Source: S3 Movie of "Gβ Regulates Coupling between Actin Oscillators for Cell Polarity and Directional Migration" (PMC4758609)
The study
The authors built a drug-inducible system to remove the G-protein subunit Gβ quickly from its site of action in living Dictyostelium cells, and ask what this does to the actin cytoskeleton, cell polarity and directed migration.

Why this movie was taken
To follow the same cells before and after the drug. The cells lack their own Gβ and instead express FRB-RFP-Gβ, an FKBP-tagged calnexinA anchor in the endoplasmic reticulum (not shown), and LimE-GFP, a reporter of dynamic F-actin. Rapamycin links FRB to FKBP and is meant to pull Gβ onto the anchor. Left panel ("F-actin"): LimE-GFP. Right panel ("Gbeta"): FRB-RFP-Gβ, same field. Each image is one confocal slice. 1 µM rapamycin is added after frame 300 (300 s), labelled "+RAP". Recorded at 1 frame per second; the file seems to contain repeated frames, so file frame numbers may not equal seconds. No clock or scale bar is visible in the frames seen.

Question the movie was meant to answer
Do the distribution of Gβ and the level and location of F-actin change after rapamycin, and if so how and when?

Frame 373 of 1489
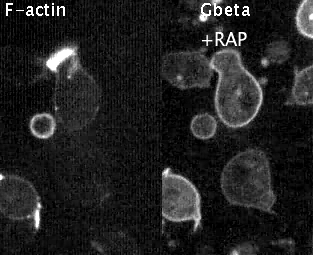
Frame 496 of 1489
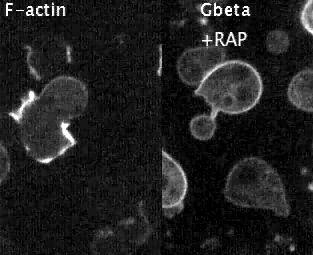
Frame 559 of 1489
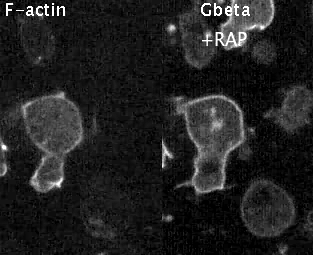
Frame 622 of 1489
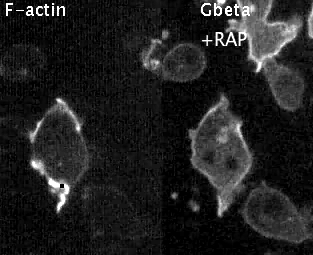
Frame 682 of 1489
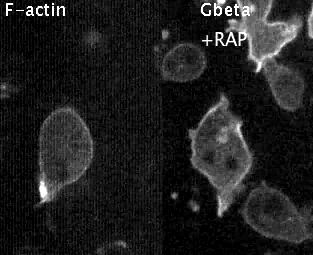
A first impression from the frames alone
After rapamycin, rim Gβ is excluded from dense actin fronts but stays under cycling cortical actin. Frames: before rapamycin Gβ lines the whole rim and even cup-like compartments (the image shown at 256 to 310). Late Gβ images are weak or missing beside dense fronts: weak at 994, along the cup in the image shown at 1276, a sharp gap at 1366 to 1426, and gaps at both opposite actin patches at 1489. The 1366 gap is closed in the image shown at 1446. At 931, Gβ lies under strong cortical F-actin, so actin alone does not exclude it. Known: rapamycin links FRB-Gβ to an ER anchor, so captured Gβ can stay at the rim only where ER meets plasma membrane. Inference: dense branched front actin pushes ER contacts away while thin cycling cortex does not. The two kinds of actin would then differ in depth or structure, and Gβ would have become an accidental rear marker.

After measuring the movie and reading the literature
Captured Gβ is scarce under lasting actin fronts
In one cell, after a drug ties the signalling protein Gβ to the cell's internal membrane network, the Gβ left at the cell edge is often missing where thick actin fronts persist but mostly stays under thin pulsing actin; the paper's own supplementary figure already shows such gaps, and what causes them is untested.

What cannot be decided comes first: without a membrane dye, the anchor channel or faster Gβ imaging, the cause of the gaps is untested, and the direction test that was possible was neutral.

What is seen: before rapamycin took effect, Gβ lined the rim, thick actin cups included; none of 191 thick-actin sectors in seven stills was a gap. In ten stills from frame 871 on, 47% of thick-actin sectors are Gβ gaps, against 6.5% under thin cortical actin and 9.5% of bare rim. Rotating the actin profile does not reproduce this (p=0.0004), and no single still carries it. By still, thick actin has clearly reduced Gβ in 6 of 10; 931, 1180 and 1303 do not. The contrast weakens if moderately thick actin is included (0.90, 2 of 10 stills). So the first reader's contrast holds as a tendency in one cell, not as a rule. Several of the reader's frame pairings used an outdated Gβ image, since the Gβ panel is renewed only about once per 60 frames.

Persistence explains much of the exceptions. Where thick actin had already stood for most of the previous 6-18 frames, Gβ is 0.55 of the median; where it was new, 0.99 (51 and 67 sectors). But Gβ is equally low where the front is going to persist (rho -0.57 against -0.61). Lasting fronts and Gβ-poor membrane go together; which comes first is open. A minute-scale comparison leans towards actin first, at p=0.07.

The rim Gβ itself is probably ER held at the plasma membrane: in S1 Gβ becomes correlated with the anchor along the rim, and Fig 3a shows a common gap. The proposed cause, dense actin pushing ER away, meets two obstacles. Gaps grow in 6 of 6 cells of S1, and in Fig 1C, which the legend places in latrunculin, so front actin is not required. And S3A shows a thin actin line over Gβ-free membrane. Fronts might arise in pre-existing gaps, or protrusions might outrun the trapped complex.

The paper prints the main picture in S3A, to argue that actin does not need local Gβ. Contacts depleted at the front of migrating cells are known, with a cause in ER shape (PMC11236710), although PANC-1 cells gather contacts near leading-edge actin (PMC3632088). What remains new is the thick/thin contrast and the tie to front persistence, in one cell. Imaging anchor, membrane dye and LimE together every second would decide it.

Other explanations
1. Patches coalesce by themselves and fronts then arise or last longer in the gaps (30%). For: gap fraction goes from 0-0.12 to 0.17-0.44 in 6 of 6 S1 cells; wide gaps in Fig 1C under latrunculin; future persistence predicts low Gβ as well as past. Against: over 60 frames, mean rho -0.26 for past and +0.06 for future LimE, but p=0.07 for nine stills. S1's own legend does not state latrunculin; that is taken from Fig 1.
2. Protrusion outruns a slow, trapped Gβ-ER complex, with no exclusion by actin as such (25%). For: gaps lie at bulging cups (871, 1243, 1366). Against: the patches at 1489 protrude little. Not separable here.
3. Optical or timing artefact: folds leaving the slice, or imperfect pairing (5%). Against: thick cups before rapamycin keep Gβ; S3A repeats the gap.
4. Bleaching or loss of Gβ (under 3%): cell mean is flat.
5. Local loss of Gβ causes actin (under 10%): thin actin is commonest over Gβ-rich rim, but future persistence does not exclude it for fronts.

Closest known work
Nearest: PMC4758609 (source, opened): S3A shows the gap. Left as new: the count over stills, the thick/thin contrast, and the link with front persistence.
PMC11236710 (Nature 2024, opened in passages): ER-plasma membrane contacts denser at the back, small and unstable at the front of migrating cells. Same polarity; differs in organism, native contacts, and cause (microtubule-regulated ER shape).
PMC3632088 (Biochem J 2013, opened in passages): STIM1 puncta and rapamycin linkers show contacts clustered near the leading edge, close to actin, in PANC-1 cells. Same kind of reporter, partly opposite result.
PMC11927589 (JCB 2025, opened in passages): contacts excluded from adhesive membranes of spreading neutrophils; more on actin-poor membrane without STIM1/2. Different system and method.
Eight searches found no Dictyostelium report of ER contacts followed against actin fronts.

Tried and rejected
Per-still rank correlation of LimE with Gβ: mixed, since thin actin goes with Gβ and thick without. Smaller patch filter counted thin rings as dense. Per-still patch comparison only p=0.08. Past-before-future as proof of direction: dropped, because within thick sectors future persistence predicts Gβ equally. My earlier example that the passing arc left no gap at 1429 was too strong: 7 of 20 thick sectors there are gapped; brief ones 1.09, persistent ones 0.37. Two scripts failed and were rerun. Stale pairings at 1276, 1426 and 1446 discarded. Neighbouring cells unusable: cut off at left, no matching LimE signal at upper right.

